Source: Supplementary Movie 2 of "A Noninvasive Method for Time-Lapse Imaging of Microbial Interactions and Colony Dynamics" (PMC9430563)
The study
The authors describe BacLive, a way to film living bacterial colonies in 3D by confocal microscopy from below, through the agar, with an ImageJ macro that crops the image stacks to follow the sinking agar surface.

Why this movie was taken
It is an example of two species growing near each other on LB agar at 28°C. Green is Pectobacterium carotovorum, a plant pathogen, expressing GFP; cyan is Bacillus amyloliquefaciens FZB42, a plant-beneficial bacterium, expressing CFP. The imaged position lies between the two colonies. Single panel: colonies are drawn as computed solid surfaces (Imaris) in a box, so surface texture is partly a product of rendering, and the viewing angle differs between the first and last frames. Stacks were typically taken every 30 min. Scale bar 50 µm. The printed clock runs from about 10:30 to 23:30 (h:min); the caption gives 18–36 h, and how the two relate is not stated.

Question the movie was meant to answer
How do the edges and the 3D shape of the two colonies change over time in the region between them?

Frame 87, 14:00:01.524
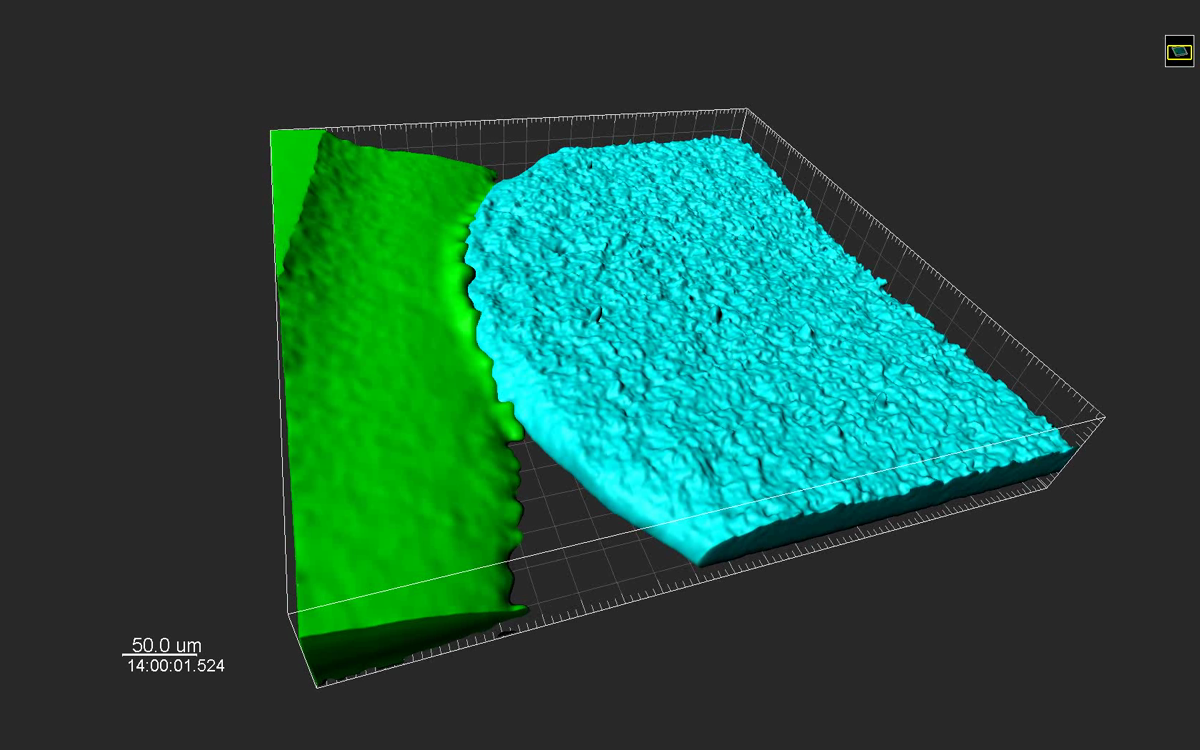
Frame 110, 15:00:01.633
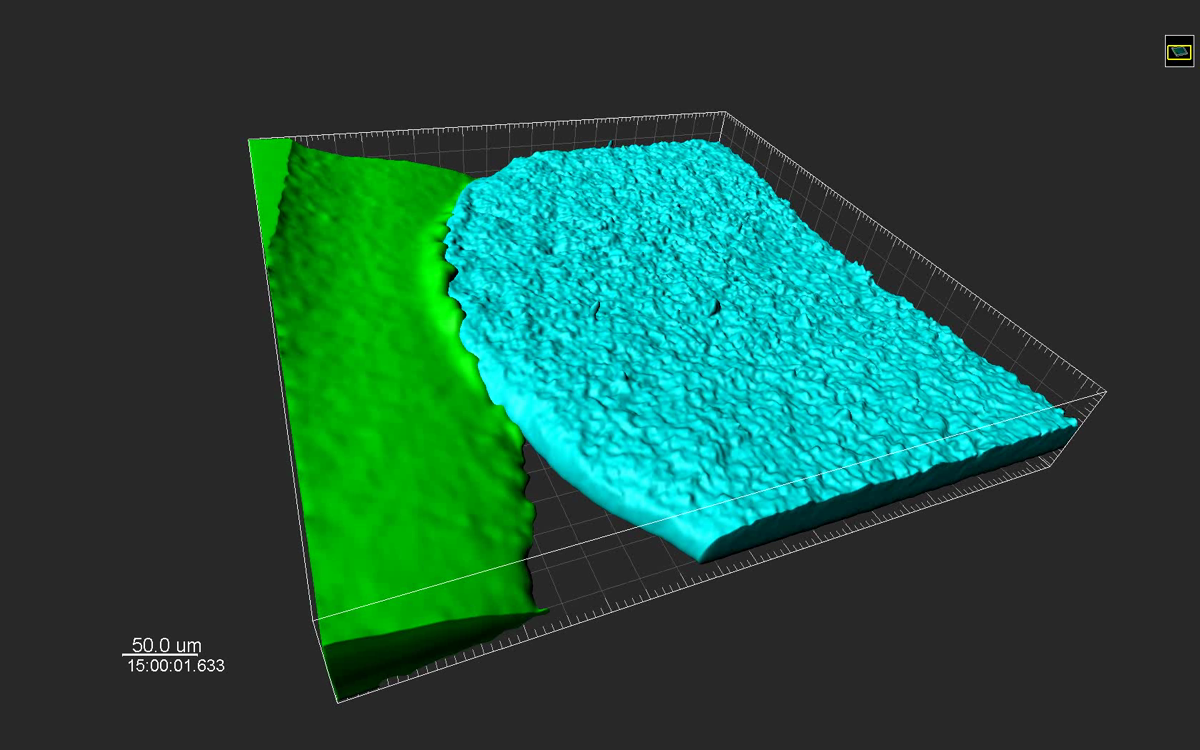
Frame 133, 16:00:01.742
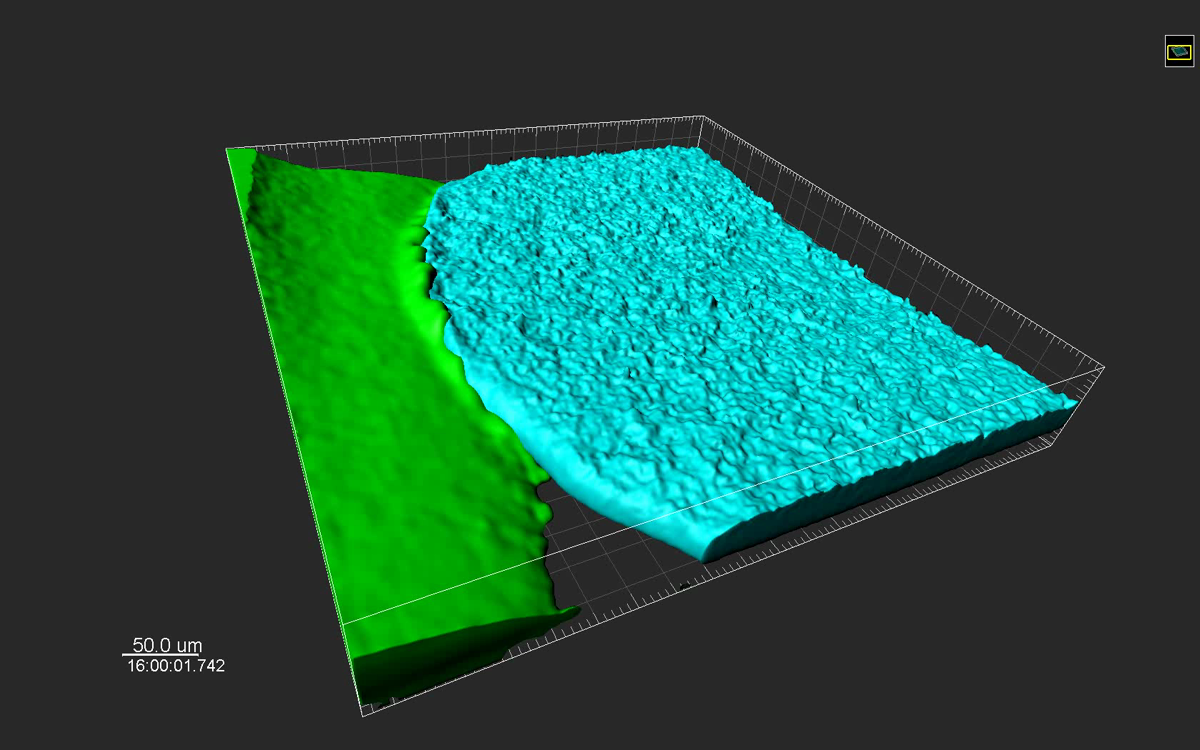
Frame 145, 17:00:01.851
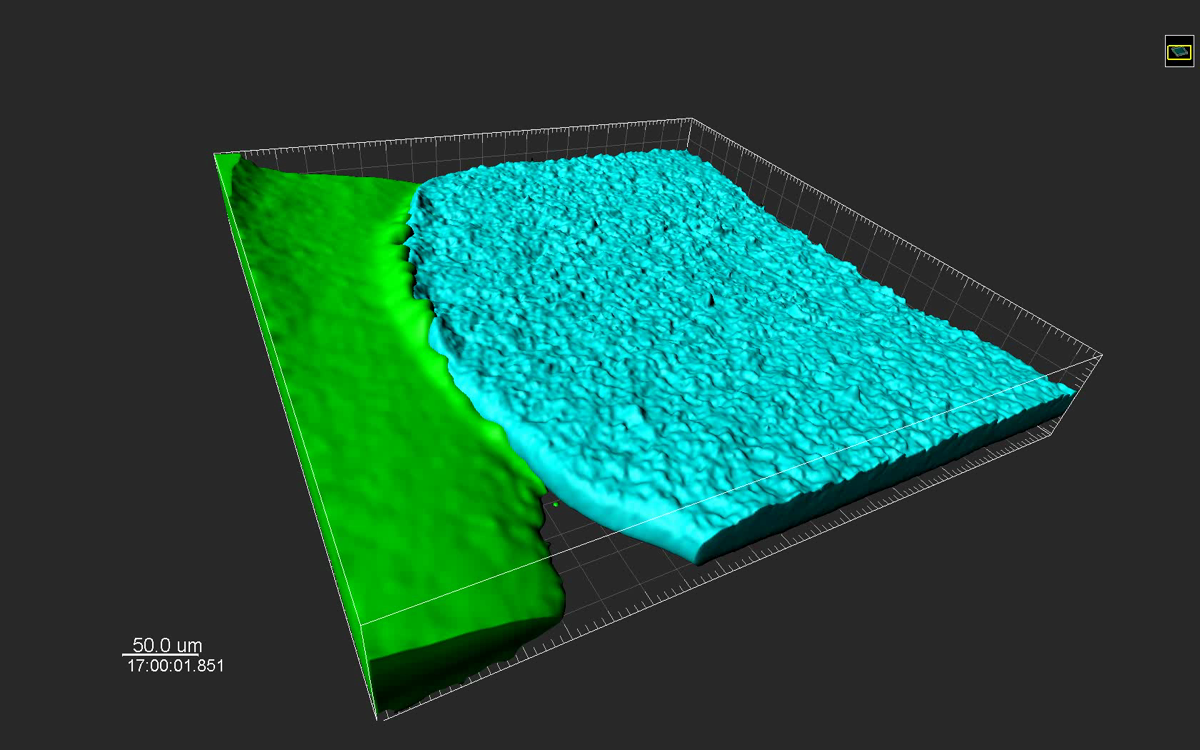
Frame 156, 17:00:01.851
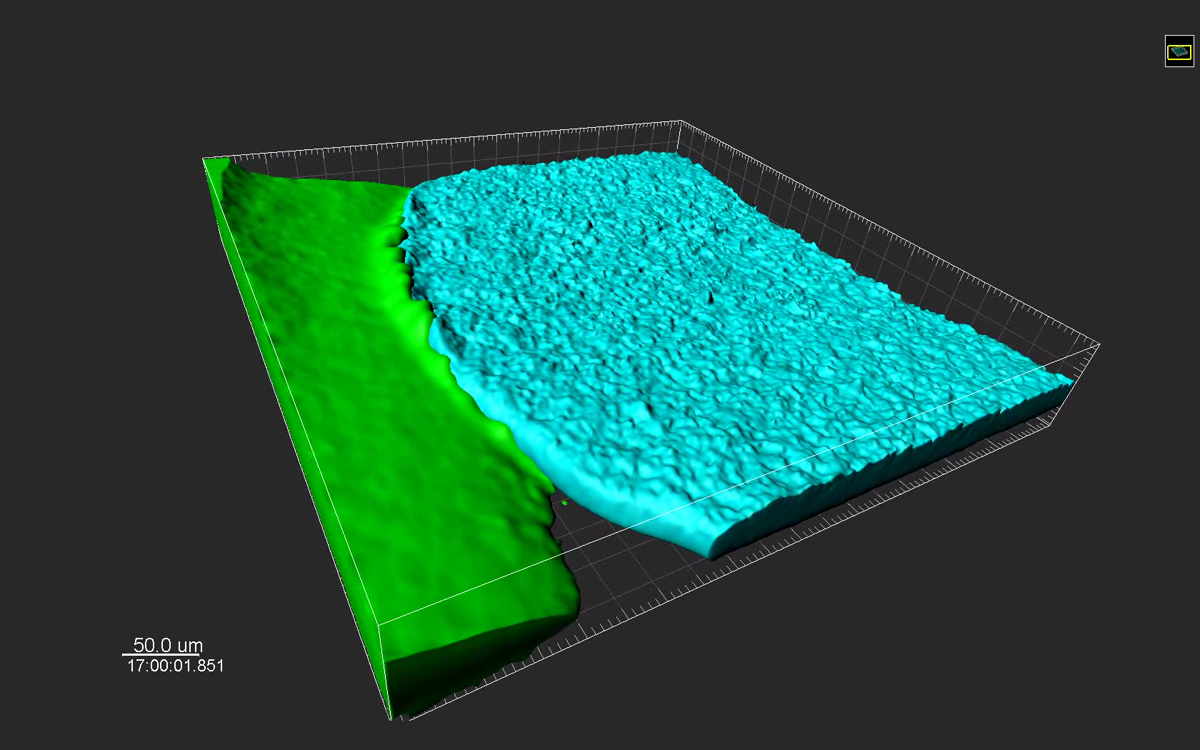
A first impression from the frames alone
Pectobacterium's detected rim draws back before Bacillus touches it. Seen: the rim at the near cut holds its line until about 13:30, then recedes in steps (about 30 µm in total, note estimate), while bare agar still separates it from Bacillus. Contact reaches this cut only by 23:00, so direct contact cannot explain the loss there. Inference: a diffusible signal (antibiotic, surfactant, pH change or nutrient drawdown) may act on the thin rim first. Starvation unrelated to Bacillus, drying, or GFP falling below the surface threshold could look the same. A retreat that depended on distance to the Bacillus front would be strong evidence for action at a distance.

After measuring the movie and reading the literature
The colony's glow retreats, its edge mostly stays
The green pathogen's drawn border pulls back about 30 µm before the rival's drawn border meets it, but in one transmitted-light movie of the same spot the real edge moves only a few µm for as long as it can be seen while the green light fades, and the authors already report and plot this "retreat".

First, what could not be tested: there is no Pectobacterium-alone or mutant movie and no raw intensity, and the transmitted rim is lost at about 16:00, just when the main retreat begins. All counts come from one field.

The first reader saw the computed green surface of Pectobacterium pull back at the near cut while dark floor still separated it from Bacillus. That is real in the rendering. After correcting for the turning camera, the rim goes from 0.229 of the box width at 10:30 to 0.152 at 21:30, about 33 µm, mostly between 16:00 and 20:00.

Movie 1 shows the same field in transmitted light; its bottom row matches the near cut to within 7 px over nine times. There, the dark floor is not simply bare agar: a rim lies outside the visible green, which is already weak 30 µm inside it. Since frame 4, a fixed green level moved inward more than the rim in 25 of 25 bands at frame 10, 7 of 7 at frame 22 (where Movie 2 starts) and 2 of 2 at frame 31, while an edge set as a fraction of interior brightness stayed within 3 px. This is what a threshold does on a sloping, dimming margin. Against this reading, the rim itself creeps inward by up to 8 px (7 µm), an inner line drifts 10-20 px, and very faint green levels, nearer to where the rendered surface sits, move less. Some real retraction is therefore not excluded.

The reader's key test was whether retreat depends on distance to Bacillus. Fractional dimming did not, in 12 rows 41-175 µm from the front. A small molecule would be nearly uniform over that range, so an inhibitor is neither supported nor excluded. Antibiotic killing, starvation and loss of GFP remain open. "No contact" also needs care: in transmitted light the Bacillus front reaches the old rim at this cut between 18:00 and 20:00, hours before the surfaces meet at 23:00.

The source paper already states that P. carotovorum stopped and then retreated at 5 µm/h, and Fig 3B plots negative edge speeds beside a still open gap. Fig S4 adds only the first 9 h. The finding is therefore not new. Inhibition of P. carotovorum at a distance by a related Bacillus is known from plates (PMC6616379), and FZB42 antibiotics from another target (PMC4534799).

One by-product may be useful. The published gap exceeds the transmitted-light gap at nine of nine times and lies closer to green-level edges, though no single level reproduces it. I infer, without proof, that the published retreat is largely fading.

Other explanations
(1) Physical retreat driven at a distance by a diffusible FZB42 product. For: inhibition halo in Fig 3A, the paper's death and retreat statements, dimming before contact, small inward creep of the transmitted rim (median -6 px = 5 µm by frame 31), inner line drifting 10-20 px. Against: rim moved much less than green in every usable band, no distance dependence. True bodily retreat of most of the 33 µm: about 20%, since the main step is unobserved in transmitted light. A diffusible inhibitor as cause of the DIMMING remains quite possible (about 50%): 41-175 µm is too short for a small molecule to keep a gradient over hours, so the flat result does not exclude it.
(2) Starvation/stationary-phase loss or bleaching of GFP unrelated to Bacillus. For: loss is under way from the first frames and smooth; the authors note loss of fluorescent-protein activity at long times, though for B. subtilis. Against: no contrary evidence, but no Pectobacterium-alone control either. About 45% as a contributor.
(3) Drying, agar sinking or z-window cropping of the thin margin. For: agar shrinks (Fig 2), rim contrast fades from 25.7 to 2.6. Against: rim nearly stationary through frame 31. About 20% as a contributor.
(4) Perspective artefact of the rotating view. Against: the change survives rectification. Under 5%.

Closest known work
NEAREST: PMC9430563 (opened, source): same experiment; reports and plots the retreat before contact. Left as new: only the separation of green edge from transmitted rim, in 1 field.
PMC6478825 (opened): same group and method, B. subtilis with Pseudomonas chlororaphis; one colony stops before contact and negative expansion rates are read as regression on the medium. Different pair; the regression comes at contact with a matrix mutant.
PMC6616379 (opened): B. amyloliquefaciens KC-1 gives clear inhibition zones against P. carotovorum on agar and carries difficidin and bacilysin genes. Same species pair, endpoint plates only, no colony edge over time.
PMC4534799 (opened): FZB42 difficidin and bacilysin inhibit and kill Xanthomonas; the sfp/bac double mutant gives no zone. Different target, no edge imaging.
PMC7023499 (opened): GFP of B. subtilis colonies declines with age at the core. Shows colony GFP can fade without a rival; different species.

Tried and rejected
Unrotated image positions (camera turns; replaced by homography). Distance-dependent dimming along the rim: not found in 5 of 5 comparisons, over a narrow 41-175 µm range. Matching the near cut to the top row of Movie 1: RMS 28 vs 7 px at the same offset; a top-row match at a +2 frame offset reaches 11 px, still worse, and the rim position (about 130 px at the bottom, 240 at the top) also favours the bottom. A single green level explaining the published gap: none fits all nine times. First automated tracking jumped onto the Bacillus halo in some rows; replaced by rim-straightened profiles. In checks low green levels pick up Bacillus signal when close; those entries were not used. Some late rim picks in a check (frames 22-35) hit the window edge and were not used. Display values are composited 8-bit, so levels are relative, not raw intensity.

